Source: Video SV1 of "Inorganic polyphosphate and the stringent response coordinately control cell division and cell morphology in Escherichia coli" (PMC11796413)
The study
The authors use E. coli mutants unable to make polyphosphate (ppk), the alarmone (p)ppGpp (relA, spoT), or both, and compare their growth, cell shape and cell division with wild type on rich (LB) and minimal media, mainly by time-lapse and electron microscopy.

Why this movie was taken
It is the wild-type reference (strain MG1655, MJG0001) on an agarose pad of MOPS minimal medium at 37°C, for comparison with mutants filmed on the same medium. Cells were grown in LB to early exponential phase before being placed on the pad. Single greyscale panel, apparently transmitted light (DIC); the caption says "fluorescent", but this strain is listed without a reporter and no fluorescence colour is seen in the two frames checked. The printed clock runs from 00:00 to 03:00, read as hours:minutes; 19 frames, so about 10 min apart if evenly spaced. Scale bar 5 µm.

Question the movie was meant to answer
How do wild-type cells behave on minimal medium over this period, in growth, division, length and shape?

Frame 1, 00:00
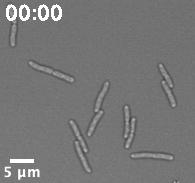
These wild-type E. coli have recently been moved from LB, which supplies amino acids ready-made, to a minimal pad where they must make their own. Each rod elongates by inserting peptidoglycan along its side wall, guided by MreB. It divides when an FtsZ ring at midcell recruits the enzymes that build the new poles, normally after the chromosomes have separated. In other work, such a downshift leaves uncharged tRNAs on ribosomes, and RelA responds by making (p)ppGpp. This alarmone curbs ribosome synthesis and helps switch on amino acid biosynthesis (PMC9884231). Polyphosphate, made by Ppk, also accumulates after such shifts. This strain has both systems, so it sets the standard for how quickly cells resume growth and at what length they divide.

At this moment the cells still carry the build of fast growth: smooth, even-width rods, mostly about 5.5–7.5 µm long, with two near 9–10.5 µm. One of the long ones has a clear notch at midcell, so it is finishing division or already two attached daughters; the other shows no clear constriction. Several rods lie in close, overlapping pairs of similar length, probably sisters, and several of these already have a faint midcell notch, so they are nearing their next division. None is visibly filamentous, swollen or lysed. A single frame cannot show whether growth has paused.

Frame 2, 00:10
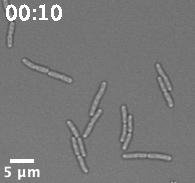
The cells are not stalled: they keep building side wall and are completing divisions. Undivided rods and the long pair gained roughly 13% in length in 10 minutes, which would mean doubling in just under an hour. That is slower than is typical in LB and ordinary for minimal medium, so biosynthesis is probably already limiting growth, though one interval is a rough estimate. The absence of a pause is notable, since wild-type E. coli filtered abruptly out of an amino acid medium can stop for about 50 minutes (PMC9884231); how long these cells sat on the pad before filming is not known.

Septation outpaces elongation. Both rods in the lower-left pair have split at midcell, the neighbouring pair has constricted deeply, and one rod in the right-hand pair and the long horizontal rod now show clear midcell septa. The smaller products are only about 3.5–4 µm long. FtsZ rings were probably assembled before transfer, so these may be divisions already committed in LB; (p)ppGpp could also favour division at shorter length, but this movie cannot show it.

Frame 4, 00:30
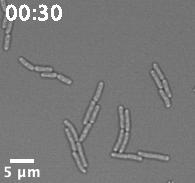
The population is dividing faster than it grows, so mean cell length is falling. Counting completed septa as divisions, the roughly 11 cells in full view at 00:00 have become about 22, one division each in 30 minutes. Undivided cells lengthened only about 25–35% over the last 20, a doubling time of roughly 45–60 minutes, which supports the earlier estimate and shows no growth arrest.

Both cells of the upper-left pair split first, then the long central rod, the last of its group; most cells are now about 3–5.5 µm. In classic downshift experiments, growth slows at once while division keeps its old pace, because replication rounds begun in rich medium still run to completion. That probably applies here, though no DNA or FtsZ is labelled.

The horizontal sisters, born near 5.3 µm, have reached about 6.7 µm, one with a faint midcell mark. Separated sisters slide alongside each other as they elongate, starting small aligned microcolonies.

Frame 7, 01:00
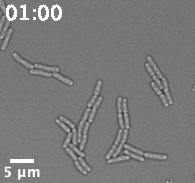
Division still outruns growth, so mean cell length keeps falling. Counting clear septa, the 22 cells have become about 38, a rise of roughly 70%, while cells that have not separated lengthened about 40–45%, a doubling time near one hour, at the slow end of the earlier estimate. In the first hour most lineages have therefore divided nearly twice while length only doubled. In fast-growing E. coli a replication round starts about an hour before the division it serves, so many of these divisions were probably also committed in LB, though neither DNA nor FtsZ is labelled.

The longer cells divided first: the horizontal sisters from about 6.7 µm, and all four lower-left and all four central-right cells from about 5–5.5 µm at 00:30. The upper-left cells, only 3.2–3.7 µm at 00:30, are now about 4.7–5.4 µm, with one constricting deeply. Longer cells dividing sooner fits adder behaviour known in E. coli (PMC5895768), and would fit a fixed division size too. One central cell is an exception, reaching nearly 8 µm without a clear septum.

As daughters elongate against neighbours, the lower-left chains buckle at their new poles and sisters slide side by side. Cell walls stay smooth and even in width.

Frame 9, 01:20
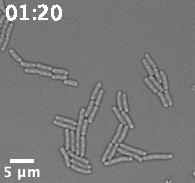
The cells keep growing at an unchanged rate, while division now depends on how recently each lineage last divided. The eight lower-left cells, short and newly born at 01:00, lengthened about 27% without dividing, a doubling time still near one hour. The total rises only from about 38 to about 43, less than growth, so the early excess of division over growth has ended.

All four upper-left cells divided. They were born at 3.2–3.7 µm by 00:30, reached about 5.5–6.5 µm and gave daughters of 3–3.4 µm, so a whole cycle on minimal medium took about 45–60 minutes and returned cells to nearly their birth length. That suggests growth and division are nearing balance. Four lower-right cells, now about 6 µm without clear septa, are probably next.

The central exception has reached about 10 µm. It elongates normally at even width along its length, so wall synthesis continues while septation lags, perhaps from a chromosome or FtsZ-ring delay.

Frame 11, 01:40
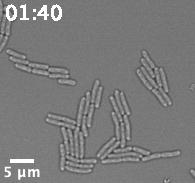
The population is mostly elongating between rounds of division, so mean cell length is rising again. Cells lengthened about 25–35% in 20 minutes, the same rate as before within error, but only about three clear new divisions appeared. The eight short upper-left cells, now about 4 µm, and the whole right-hand group grew without dividing. After the shared burst following transfer, lineages are probably still partly in step, so this looks like a trough between rounds rather than a division block, and it weakens my suggestion that growth and division were nearing balance. Several lower-left cells, undivided since about 01:00, already show midcell notches, so the next round is starting there.

The central exception supports that: it split near midcell into daughters of about 6.5 µm, so its septation was delayed, not lost, and its site was still placed correctly, as the Min and nucleoid-occlusion systems normally ensure. The longest lower-right cells are dividing as predicted: one has split, two just over 8 µm are constricting, and one near 7.5 µm shows no clear septum.

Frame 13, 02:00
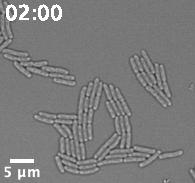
The next round of division has arrived, which supports reading 01:40 as a trough and not a block. Most lower-left cells, newborn near 01:00, have divided, giving a cycle of about 50–60 minutes. The horizontal sisters of that group split near 6–7 µm into daughters around 4 µm, and the upper central-right trio divided too. The right-hand group has begun its own round, going from 8 to about 11 cells. My rough count rises from about 46 to the upper 60s, while undivided cells lengthen about 25–30%, so mean length is falling again at an unchanged growth rate.

Lineages keep their own timing. The eight upper-left cells, born by 01:20, all remain undivided at about 4.2–5.8 µm, mostly below the length at which their mothers divided. Both constricting lower-right cells have finished. Two rods in the central and lower-left stacks exceed 8 µm without a clear septum, but these are the daughters of the late central cell: they were born near 6.5 µm and have grown for only about 20–30 minutes, so their length is inherited from its delay.

In the lower-left stack, elongating sisters buckle apart at their new poles, probably because neighbours block their path. Rods stay even along their length, with no visible lysis.

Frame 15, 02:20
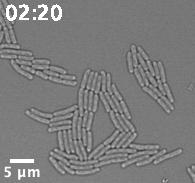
Growth and division are now close to balanced across the population, because lineages at different cycle stages offset one another. My rough count rises to about 85–90, roughly 30%, while undivided cells still lengthen about 25–30%. The right-hand group supplies part of this, completing its round from about 11 to 16 cells.

Five of the eight upper-left cells have divided, giving daughters near 3–3.5 µm, a cycle of about 50–60 minutes from birth by 01:20; their other three sit near 5.5–6.5 µm without clear septa. That nearly repeats their mothers' cycle, supporting a settled minimal-medium rhythm. The lower-right cells are in the opposite phase, undivided at about 6–6.5 µm and probably next. Both long daughters of the late central cell have split, somewhat off-centre, after reaching about 9–10 µm. Born near 6.5 µm, they added about 3–3.5 µm in only about 40 minutes, close to what the short upper-left cells add in a longer cycle. Their own division was therefore not late, and this fits the adder, in which large newborns divide sooner (PMC5895768), though crowding makes the boundaries uncertain.

Growth pressure reshapes the colony: central-right chains fold at new poles, and two oblique lower-left cells swing parallel to that group's horizontal sisters. Rods bend slightly but stay even along their length, suggesting side-wall synthesis remains well controlled.

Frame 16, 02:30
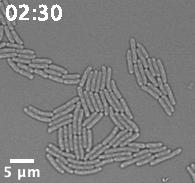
The cells keep growing at the same pace, about 12–15% longer in 10 minutes, and the next divisions come from the lineages that were due. In the lower-right stack, three cells of about 6 µm have split into daughters near 3–3.5 µm, as has a longer neighbour. Two others, now about 6.5–7 µm, show no clear septum. The three late upper-left cells appear to have divided too, so that group has completed its cycle with only about 10–20 minutes' spread. The right-hand group elongates with no clear new division, so lineages remain out of phase.

The sharpest change is mechanical. The long central-left columns have buckled: one pair swings obliquely into the open space, and the row above tilts until it lies parallel to the opposite arm, partly closing the gap. Elongation between crowded ends probably built up compression, released at the weakly joined new poles. The upper-left chain now touches this colony and may add load. Individual rods stay smooth and even in width.

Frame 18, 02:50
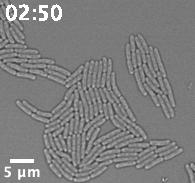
The wild-type colony still grows at close to its earlier pace, and the next divisions fall in its crowded lower-left half. The column cells there show septa by 02:40 and form two rows of shorter rods by 02:50. The curved projecting pair, about 5.5–6.5 µm long at 02:30, splits into daughters near 3.3–4 µm, and so do several oblique neighbours. Both late lower-right rods have also divided, so their septation was delayed, not blocked. Most right-hand and upper-row cells lengthen about 20–25% without clear division, apart from one right-hand rod that has split, so lineages remain out of phase.

Continued growth is packing the colony. The columns push into the lower layer, whose left end turns upright and cups their base, while two rods tilt into the central gap as its lower arm flattens. The upper-left chain's end pair rotates against the colony, consistent with mutual pushing but not proof that the chain drove the earlier buckling. New poles probably act as hinges; the rods stay even along their length, without visible lysis.

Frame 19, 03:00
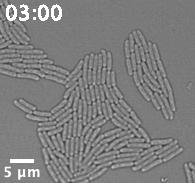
The wild-type cells finish the movie still growing and dividing. The upper row of the columns, about 5.5–6 µm and nearly all undivided at 02:50, has split almost together into daughters near 3–3.3 µm. These neighbouring cells are probably close relatives of similar age, so they reach division size in step. The right-hand group is starting its next round: at least two rods near 6 µm have divided, while another, near 6.5 µm, shows no clear septum. Undivided cells gained roughly 12%, much as in the first interval.

Expansion also rearranges the colony. Lower-left oblique rods turn sideways and push outward, the layer cupping the columns becomes a sharper V, and the central gap shrinks. Outlines blur where the columns press into the V, so cells there may be starting to overlap. In the projecting pair, one daughter slides past its sister, suggesting that new poles hold together only weakly.

Over three hours, wild type sustains roughly hourly doubling of length, shortens from about 5.5–7.5 to 3–6.5 µm, and divides with some late septa but no visible filaments or lysis. The rods also appear about 15% narrower than at the start, as expected for slower growth, since E. coli is wider in rich media (PMC6691162), although focus could contribute. The movie cannot assign this to (p)ppGpp or polyphosphate; that requires the mutants.

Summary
Wild-type *E. coli* elongates by adding side wall and divides at midcell. Moved from LB to minimal medium, these cells kept growing, gaining about 13% in the first 10 minutes and then doubling in length roughly hourly. Division initially outpaced growth: rods mostly 5.5–7.5 µm long at 00:00 doubled in number by 00:30 and rose another 70% or so by 01:00, leaving many cells near 3–5 µm. As in classic downshift work, these were probably divisions already committed in LB. From 01:20 to 01:40 few cells divided while elongation continued; a new round arrived by 02:00. Several lineages then completed cycles in about 50–60 minutes, from roughly 3–4 to 5.5–7 µm, and by 02:20 growth and division were nearly balanced because lineages were out of phase. Between 02:20 and 03:00 expansion buckled cell chains and packed the colony. Amino acid synthesis, (p)ppGpp and polyphosphate probably support such adjustment, but none was measured here.

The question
Wild-type cells grow without visible arrest, divide repeatedly, become shorter and remain regular rods. The movie answers this clearly for growth, division and length. Frames 00:00–01:00 show the fall in length, 01:20–02:00 the pause and next round, and 02:20–03:00 continued cycling, ending with cells of about 3–6.5 µm. Shape is answered partly: there are no visible filaments, bulging or lysis, and each rod is even along its length. Rods seem to narrow gradually, by about 15% over three hours, seen both in exposed cells and in the spacing of packed neighbours; the cells are only a few pixels wide and focus may drift, so the amount is uncertain. Counts are estimates, crowding hides some late boundaries, and this is one field. The movie sets a reference; roles for (p)ppGpp or polyphosphate require the mutants.

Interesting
1. Growth shows no clear lag after transfer, although wild-type cells in liquid stopped for about 50 minutes when amino acids were removed abruptly (PMC9884231). Cells may induce biosynthesis quickly, carry over LB nutrients, or have adapted before filming began. I am fairly sure of the observation, unsure of the cause. Test with washed cells in a microfluidic shift, a biosynthesis reporter and (p)ppGpp measurements.

2. One central cell divided late, reaching about 10 µm by 01:20 and splitting near midcell by 01:40. Its daughters, born near 6.5 µm, divided again by 02:20 after adding about 3–3.5 µm, much like ordinary cells, so one delay left long descendants that cycled faster, as an adder predicts. The delay is clear; its cause, perhaps slow chromosome separation or FtsZ-ring assembly, is a guess, and two daughters are too few to prove an adder. Test by tracking labelled FtsZ and nucleoids through the shift.

3. Sisters slide side by side, and chains fold at new poles (01:00, 02:30). This could reflect growth pressure combined with stronger adhesion at old poles, reported elsewhere for *E. coli* (PMC5856753). I am confident of the folding, moderately so of compression, less so of adhesion. Test with adhesin mutants (*flu*, *fim*) and pads of different stiffness, while tracking pole age.

